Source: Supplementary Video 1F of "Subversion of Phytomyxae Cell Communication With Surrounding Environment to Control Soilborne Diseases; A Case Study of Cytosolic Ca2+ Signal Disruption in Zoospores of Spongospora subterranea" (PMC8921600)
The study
The authors treat zoospores of Spongospora subterranea, the soilborne pathogen that causes powdery scab of potato, with compounds that interfere with Ca2+ signalling, and test swimming, chemotaxis, root attachment and root infection.

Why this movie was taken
It is one of three replicate videos, each of a different zoospore, in 5 µM trifluoperazine, a calmodulin antagonist; other videos show zoospores in deionized water or 50 µM LaCl3. Zoospores were suspended in the solution for about 10 min, then placed in a covered chamber about 0.18 mm deep and filmed by phase contrast at 400×, with an individual zoospore brought into focus. There is no fluorescent marker. Zoospores are round to ovoid, about 4.8 µm across, with one short and one long flagellum. Single panel; recorded at 59.94 frames per second and standardized to 30 s. No scale bar is given.

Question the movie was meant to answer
How does a zoospore move in trifluoperazine, in path and speed, compared with one in water?

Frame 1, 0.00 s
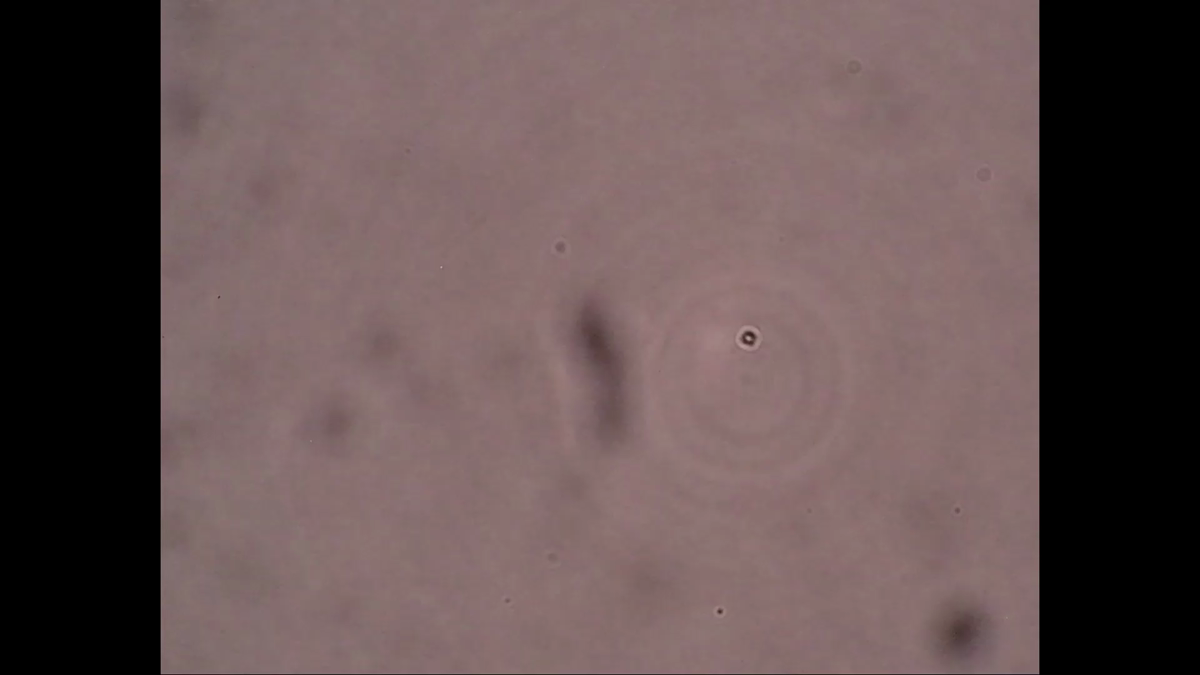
The small round cell in focus is presumably the chosen zoospore of *Spongospora subterranea*, a wall-less swimmer released from resting spores in soil. It must reach a potato root on limited stored energy, then attach, encyst and infect. Its two unequal flagella drive it: in eukaryotic flagella generally, dynein motors slide the axoneme's microtubule doublets to make bends, and Ca2+, partly through calmodulin, adjusts beat shape and frequency and so steers the cell. Trifluoperazine binds Ca2+-loaded calmodulin and blocks its action on target proteins, though it can also disturb membranes. The experiment asks whether a zoospore deprived of this signalling can still generate thrust, and whether it can still hold or change course.

After about 10 minutes in the drug, the cell is still compact and rounded, with a dark body, a sharp edge and an unbroken phase halo, so it has not visibly burst or swollen. The bright centre depends on focus and cannot be assigned to an organelle. Neither flagellum is resolved, so the frame cannot show whether they are beating, stalled or shed, or exclude a cell that has begun to encyst. The elongated dark shadow beside it and the fainter smudges are probably dirt in the optics rather than cells, because the same set recurs in the video assigned to LaCl3, which shows a different scene. Speed and path need later frames.

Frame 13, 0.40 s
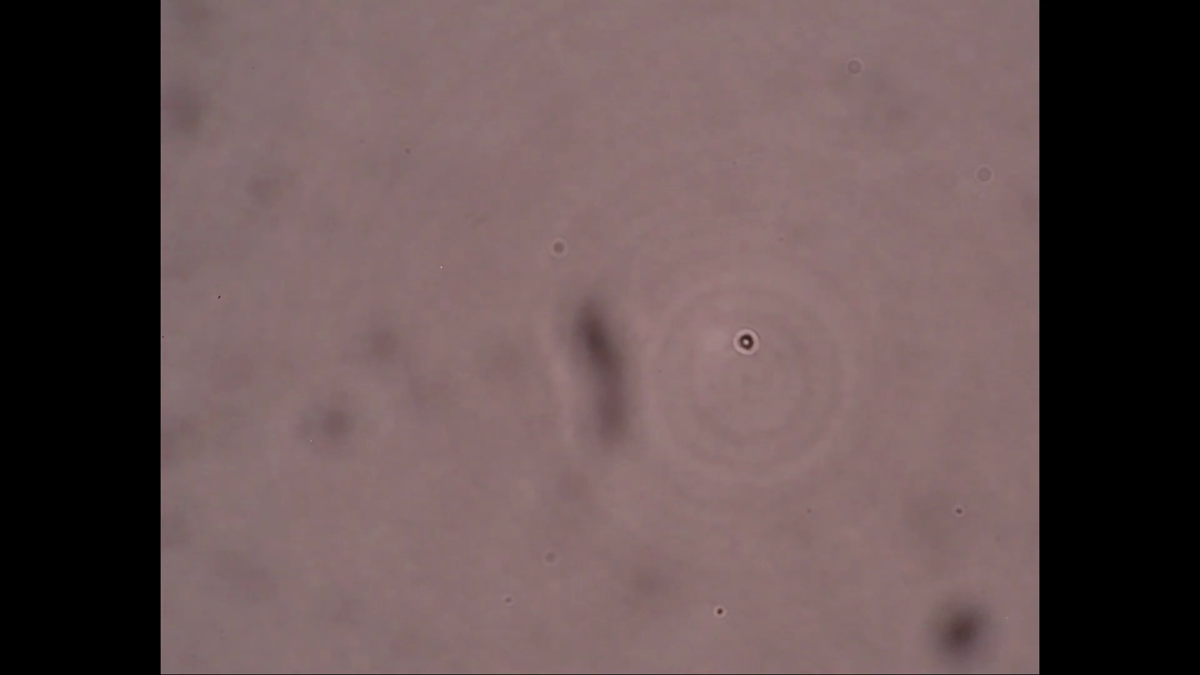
The zoospore makes almost no headway: its body shifts by about a third of its own diameter, nearly all in the first 0.13 s, then wavers around the new position. Taking the dark body as 4.8 µm wide, that is roughly 1.5 µm. The zoospore in the first video assigned to water swims at about 60 µm/s, which would carry it some 24 µm along its path in this time. Free particles nearby jitter without a shared direction, so bulk flow is an unlikely cause. Brownian motion should move a cell this size by only about 0.4 µm, so a weak or poorly coordinated flagellar push is plausible but unproven.

The bright centre changes from oblique to round, which fits rocking or turning of the cell, or a slight change in depth. The edge and halo stay intact, so the cell has not visibly ruptured. Calmodulin blockade could disturb the beat, but a pause, surface contact or early encystment would look similar over 0.4 s.

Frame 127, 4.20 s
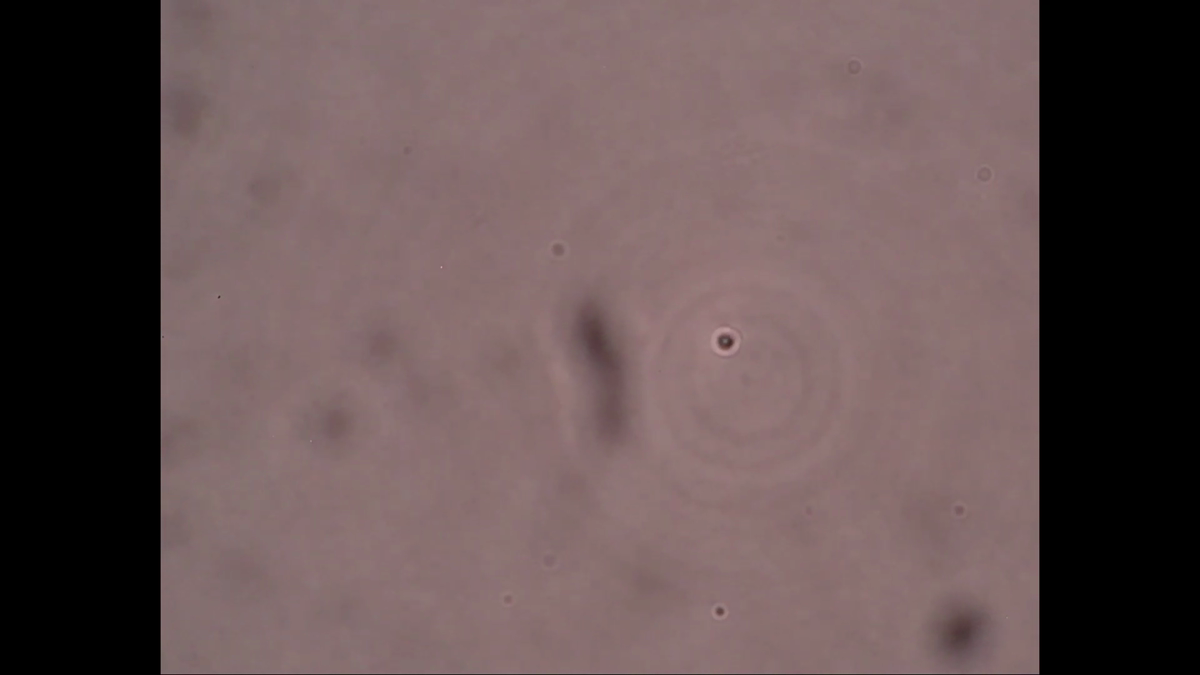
The zoospore is still generating thrust but spends it turning on the spot. Its path traces a small clockwise circle, as viewed, about 6.5 µm across, returning near the start after about 2.5 s and then beginning a second turn in the same direction. Its usual speed is near 8 µm/s, with a brief hesitation around 3.2 s. Steps of 2–5 µm per 0.6 s are several times what Brownian motion should give, and free particles drift in different directions, so working flagella are now much more likely than passive jitter or flow. Net displacement is only about 1.4 body diameters.

The bright centre changes shape, consistent with rolling, and the wider halo at the end suggests a change in depth. A persistently asymmetric beat, or poor coordination between the two flagella, would produce such turning. In other flagellates Ca2+ changes beat asymmetry, with calmodulin one of several sensors bound to the axoneme (PMC4415241), so the drug may be acting there. A flagellum stuck to the glass could also hold the cell in a loop. The first water video shows that circling alone is not abnormal: its zoospore also loops, but in circles about 30 µm wide at about 60 µm/s.

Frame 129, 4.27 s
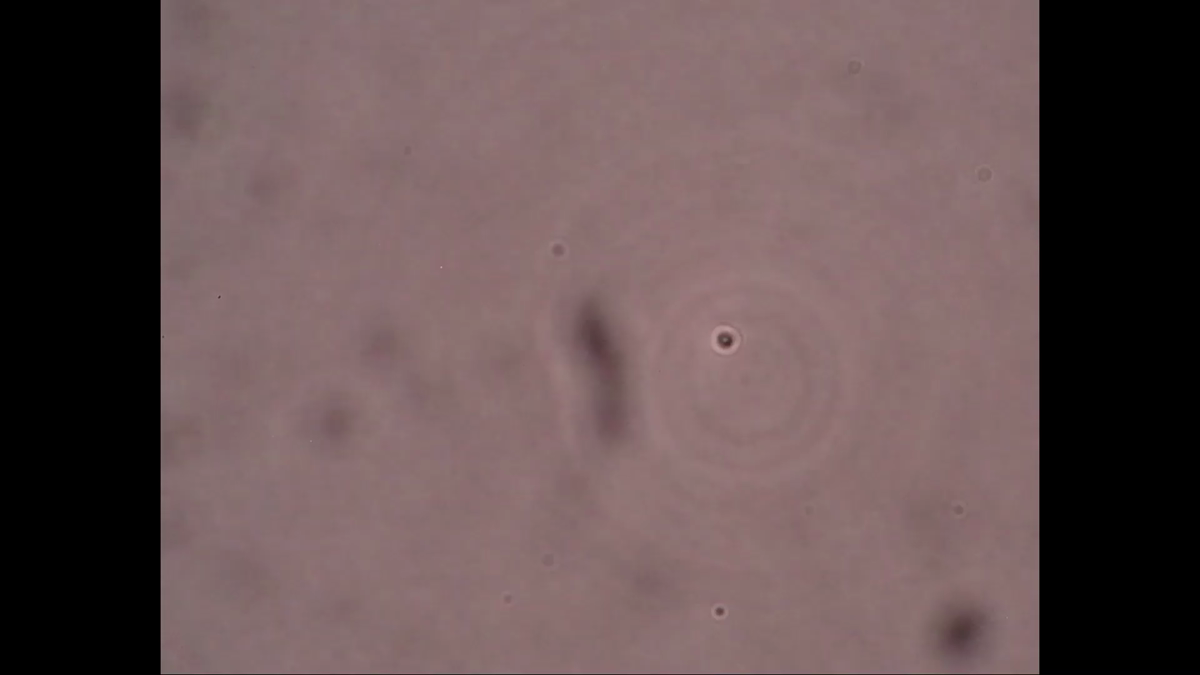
The zoospore advances only slightly, by about a tenth of its body width, or roughly 0.5 µm in 0.07 s. Brownian motion would typically give about 0.15 µm in this time, so a small active push is likelier than passive drift, though the step is near the limit of measurement. It corresponds to very roughly 7 µm/s, within the range of its circling speed, but frames are unevenly spaced in time and so short a step gives no reliable speed. The cell is therefore not making a fast, hidden dash across the field at this moment, although this does not rule out faster bursts at other times.

The bright centre becomes smaller and shifts slightly off-centre, which fits a little rocking but could equally be a change in focus or compression. The edge and halo remain intact. The flagella are still unresolved, so this short step cannot separate a drug-altered beat from a flagellum held at the glass.

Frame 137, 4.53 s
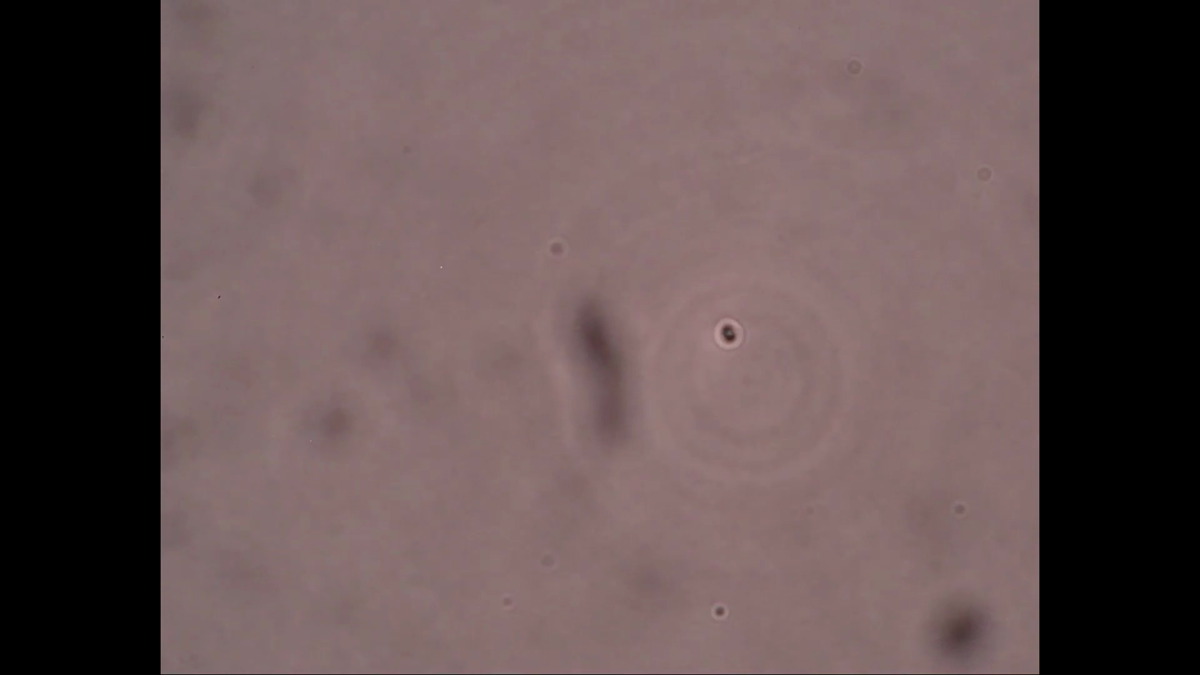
The zoospore's propulsion is uneven: it makes one short push and then almost stalls while its body turns. It moves about 1.9 µm in the first 0.1 s, several times the roughly 0.2 µm expected from Brownian motion, and then only about 0.5 µm over the remaining 0.17 s. The peak speed cannot be read from so few unevenly timed frames; averaged over a third of a second, the cell does not exceed about 8 µm/s here, no faster than its circling. It therefore alternates between faster and slower phases.

During the slow phase the outline goes from nearly round to oval, and the bright centre becomes irregular. An ovoid cell rolling to show its longer side would look like this, although a focus change may contribute. The flagella probably still beat but convert little of their work into sustained travel. Intermittent or poorly coordinated beating under calmodulin blockade could do this, as could a flagellum caught on the glass; the pause alone does not distinguish them.

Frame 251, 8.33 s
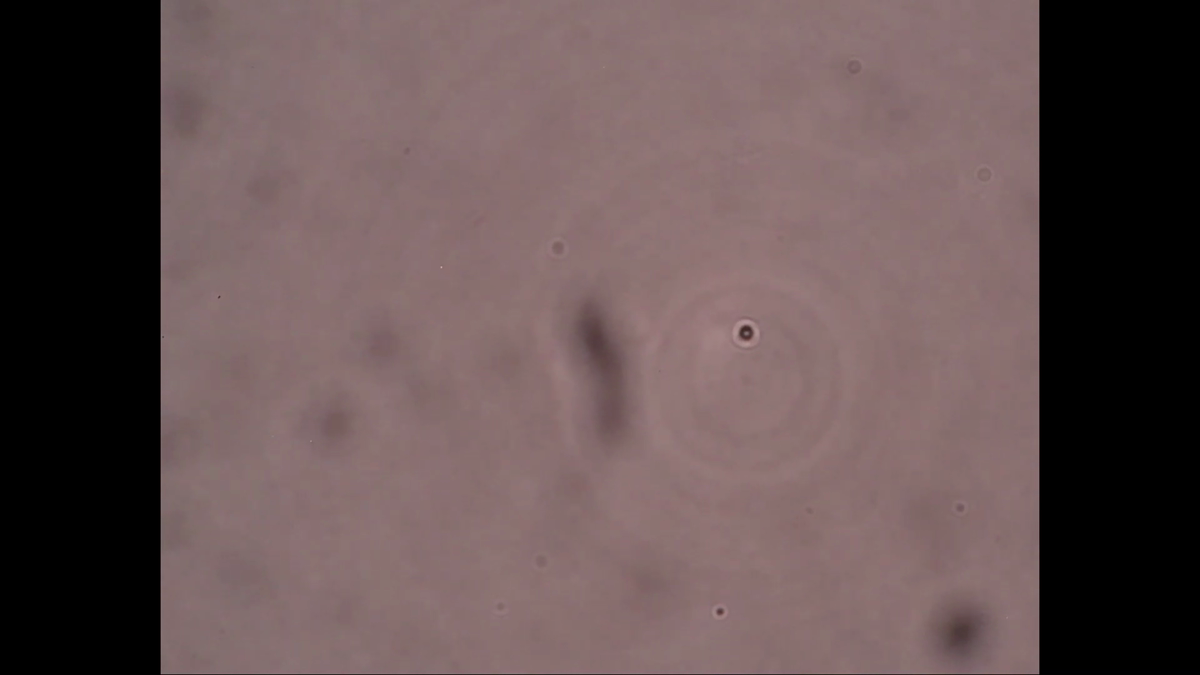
The zoospore keeps circling on one spot with a steady rhythm, so its flagella are supplying sustained thrust with a persistent turning bias. After creeping about 2 µm in the first 0.6 s, it picks up to roughly 7-9 µm/s and completes a clockwise loop (as viewed) about 7 µm across. It passes within about 1 µm of the same points 2.5 s later, matching the earlier loop time. This weakens the idea in the 4.53 s note that intermittent beating limits its travel; that near-stall was a brief hesitation.

A beat with constant asymmetry, or one flagellum consistently outpulling the other, would produce such a circle, perhaps because calmodulin blockade prevents the cell correcting its course. A flagellum held at the glass predicts the same fixed loop. The loop's shift of about 1 µm per turn cannot distinguish them, because Brownian drift alone could move a free circling cell that far.

The intact edge and continued swimming argue against completed encystment or severe membrane damage.

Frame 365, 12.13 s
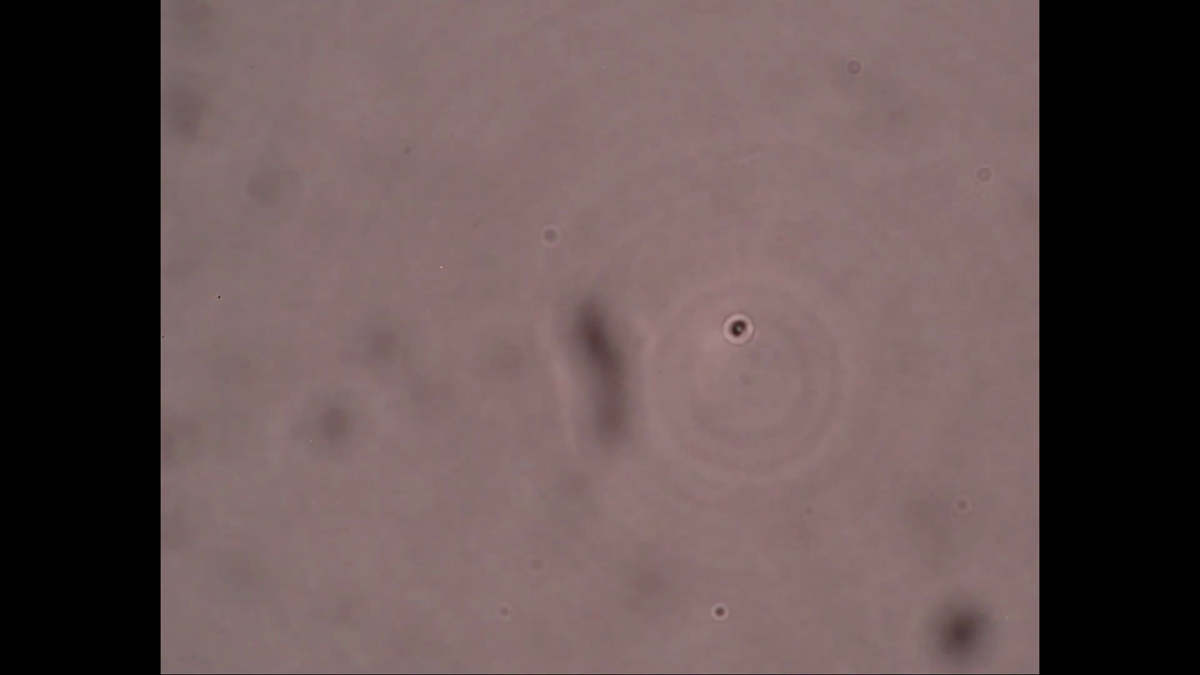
The zoospore completes most of another turn, then loses its rhythm, so thrust or its in-plane part falls while the cell stays active. For about 1.9 s it sweeps clockwise as viewed at roughly 6-9 µm/s. Over the next 1.9 s it covers only about 4 µm, in steps of about 1, 2.5 and 0.7 µm; the middle step exceeds the roughly 0.5 µm expected from Brownian motion, but the others are close to it. At the usual 2.5 s return time it is still 4-5 µm short of its starting point. The 8.33 s note therefore called the rhythm steady too soon, and intermittent propulsion is again plausible, although tight turns between samples could be missed.

As it slows, its outline becomes more oval and its bright centre irregular, so it has probably rolled or tilted, perhaps aiming thrust along the viewing axis. Failing coordination between the flagella under calmodulin blockade would also fit, as would a flagellum snagged on glass. The sharp, intact edge gives no sign of lysis.

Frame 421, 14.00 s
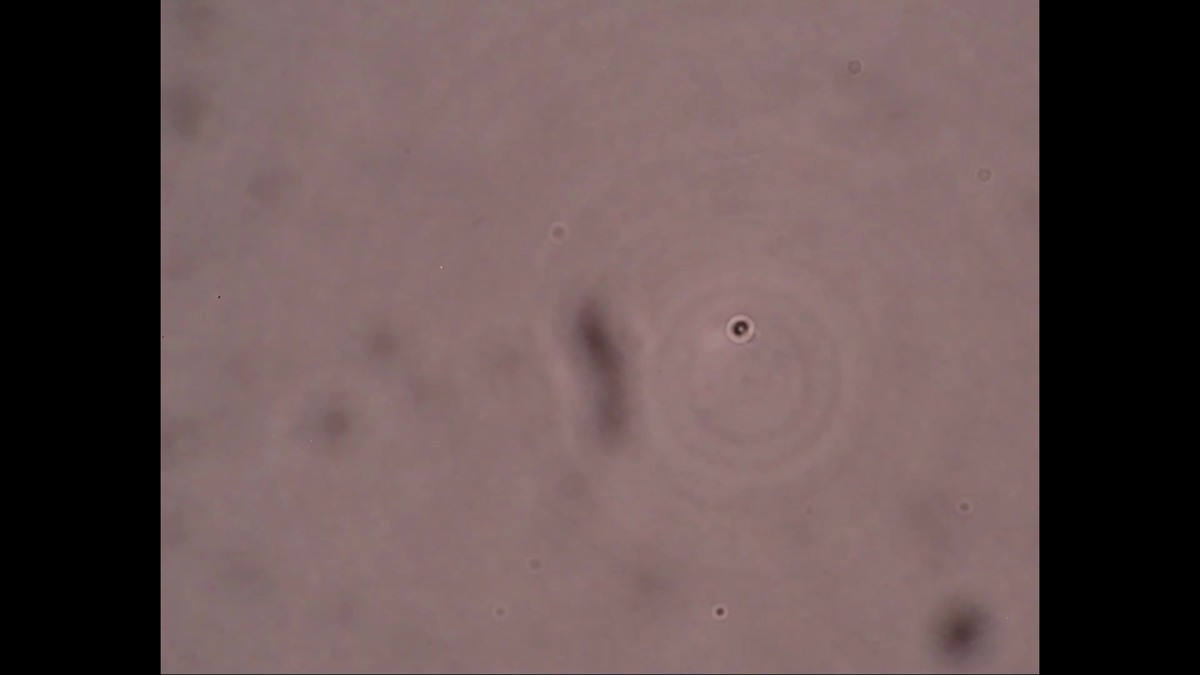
The zoospore has stopped travelling. Over 1.9 s it moves only about 0.9 µm, roughly what Brownian motion alone would give, whereas its earlier circling would have carried it most of the way around a 7 µm loop. It stays near one point throughout, so the slowdown has become a pause and effective thrust has probably fallen close to zero. The point where it stops lies on the rim of its former circle, about 3 µm from the centre.

The cell also stays sharply focused. Thrust along the viewing axis at its former 6–9 µm/s would have moved it more than 10 µm in depth, so the tilted-thrust idea in the 12.13 s note now looks unlikely, unless the cell is pressed against the glass.

The outline stays oval, giving no sign of rounding toward encystment. A faint dark speck becomes visible at the cell's edge from about 13.4 s; it could be a curled flagellar tip, or debris on a flagellum or beside the cell. The flagella may have stalled, be beating without coordination, or be held at the glass. Calmodulin blockade could cause the first two, but the cell also started almost still and then swam, so this stop may be reversible.

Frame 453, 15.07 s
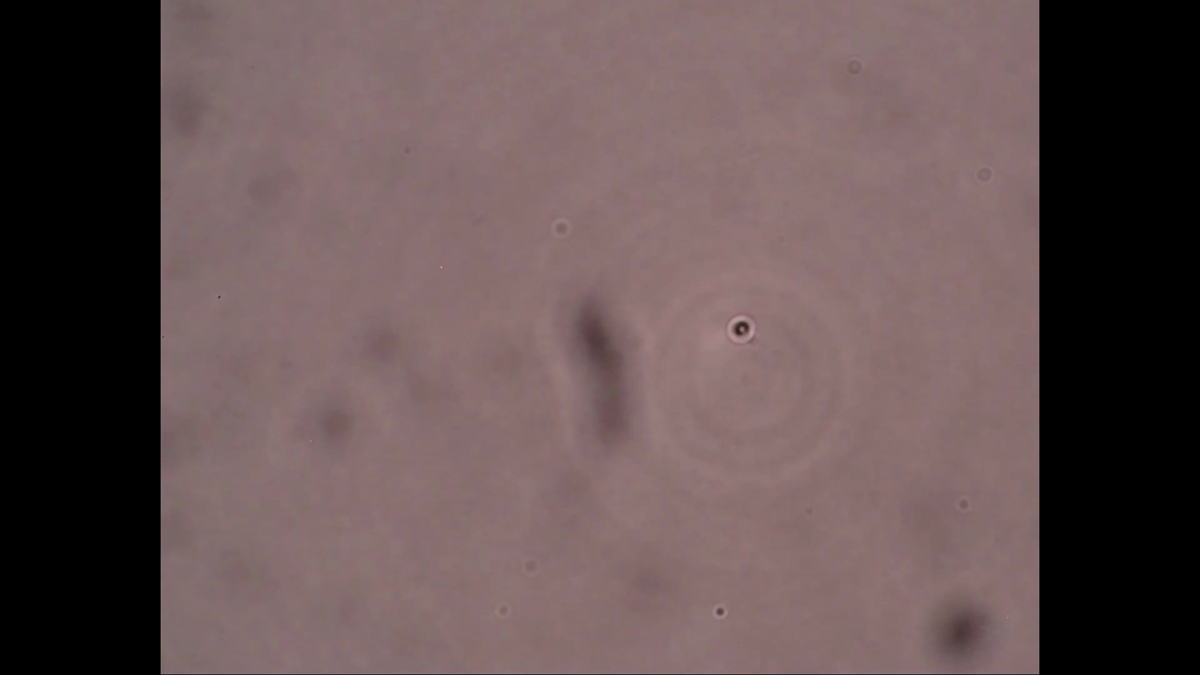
The zoospore stays parked, and its pause now spans about 3 s, longer than one of its earlier 2.5 s circuits. It shifts only about 0.3-0.4 µm in 1.07 s, within the roughly 0.6 µm expected from Brownian motion, so no net thrust is detectable. Small particles nearby wander a micrometre or more in different directions, so the fluid is not flowing; the cell's smaller movement is expected from its larger size and does not prove attachment to the glass.

The body also barely turns, with only a slight recentring of its bright centre. Uncoordinated but vigorous beating should rock such a small cell, so stalled or very weakly beating flagella now seem likelier, although flagella held at the glass remain possible. Calmodulin blockade might prevent a restart, but an ordinary pause would look the same. The outline does not become visibly rounder, so this interval adds no support for encystment, and the intact edge again argues against lysis.

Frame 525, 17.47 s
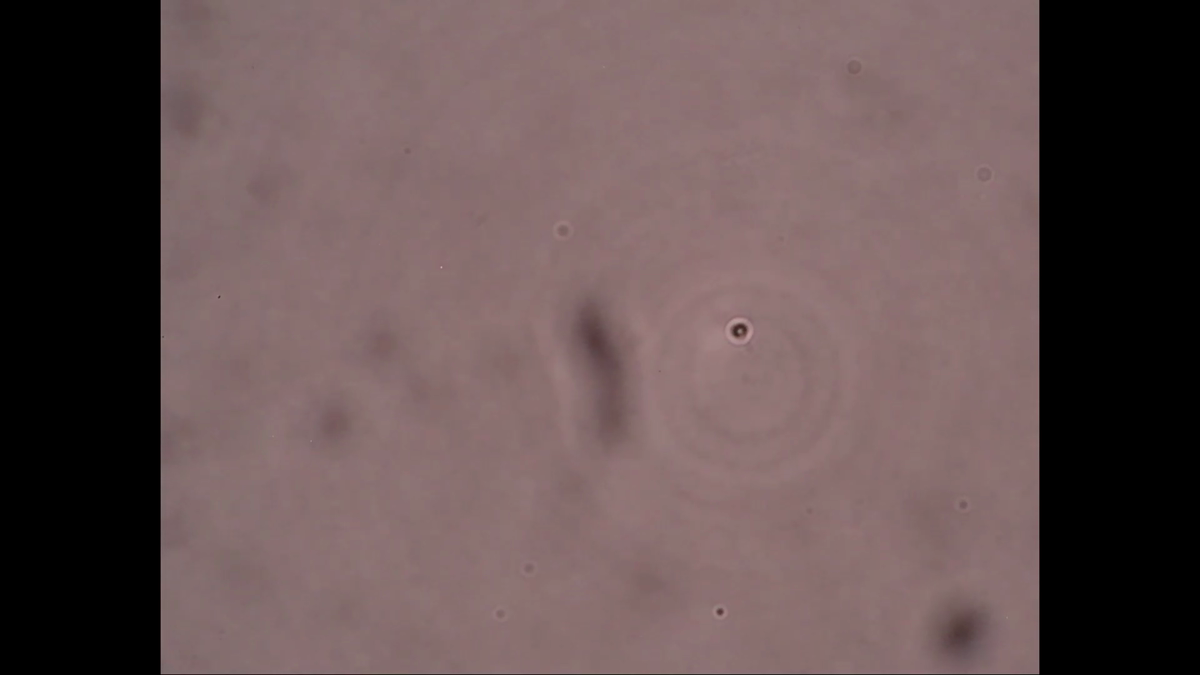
The zoospore remains parked, and its loss of travel has now lasted about 5 s, the time of two earlier circuits. It ends only about 0.8 µm from where it was 2.4 s ago, close to the 0.9 µm expected from Brownian motion. In between it makes one clear excursion: from about 16.5 s it wanders up to about 1.6 µm away, then moves back by about 1.5 µm between 17.27 and 17.60 s, several times the roughly 0.35 µm expected passively. Residual flagellar activity could drive this, and the quick return toward the same spot would fit a flexible tether pulling it back.

The bright centre shifts only slightly, which fits the 10–15° of passive rotation expected for a cell this size. The faint speck stays on the same side of the cell throughout and stands clear of its edge during the excursion, about 7 µm from the cell's centre; a free particle that small would be expected to wander off, so it may be attached. Stalled or feebly beating flagella remain likeliest, perhaps because of calmodulin blockade; depleted energy or a normal long rest would look the same. The sharp edge persists, and early encystment without a visible shape change cannot be excluded.

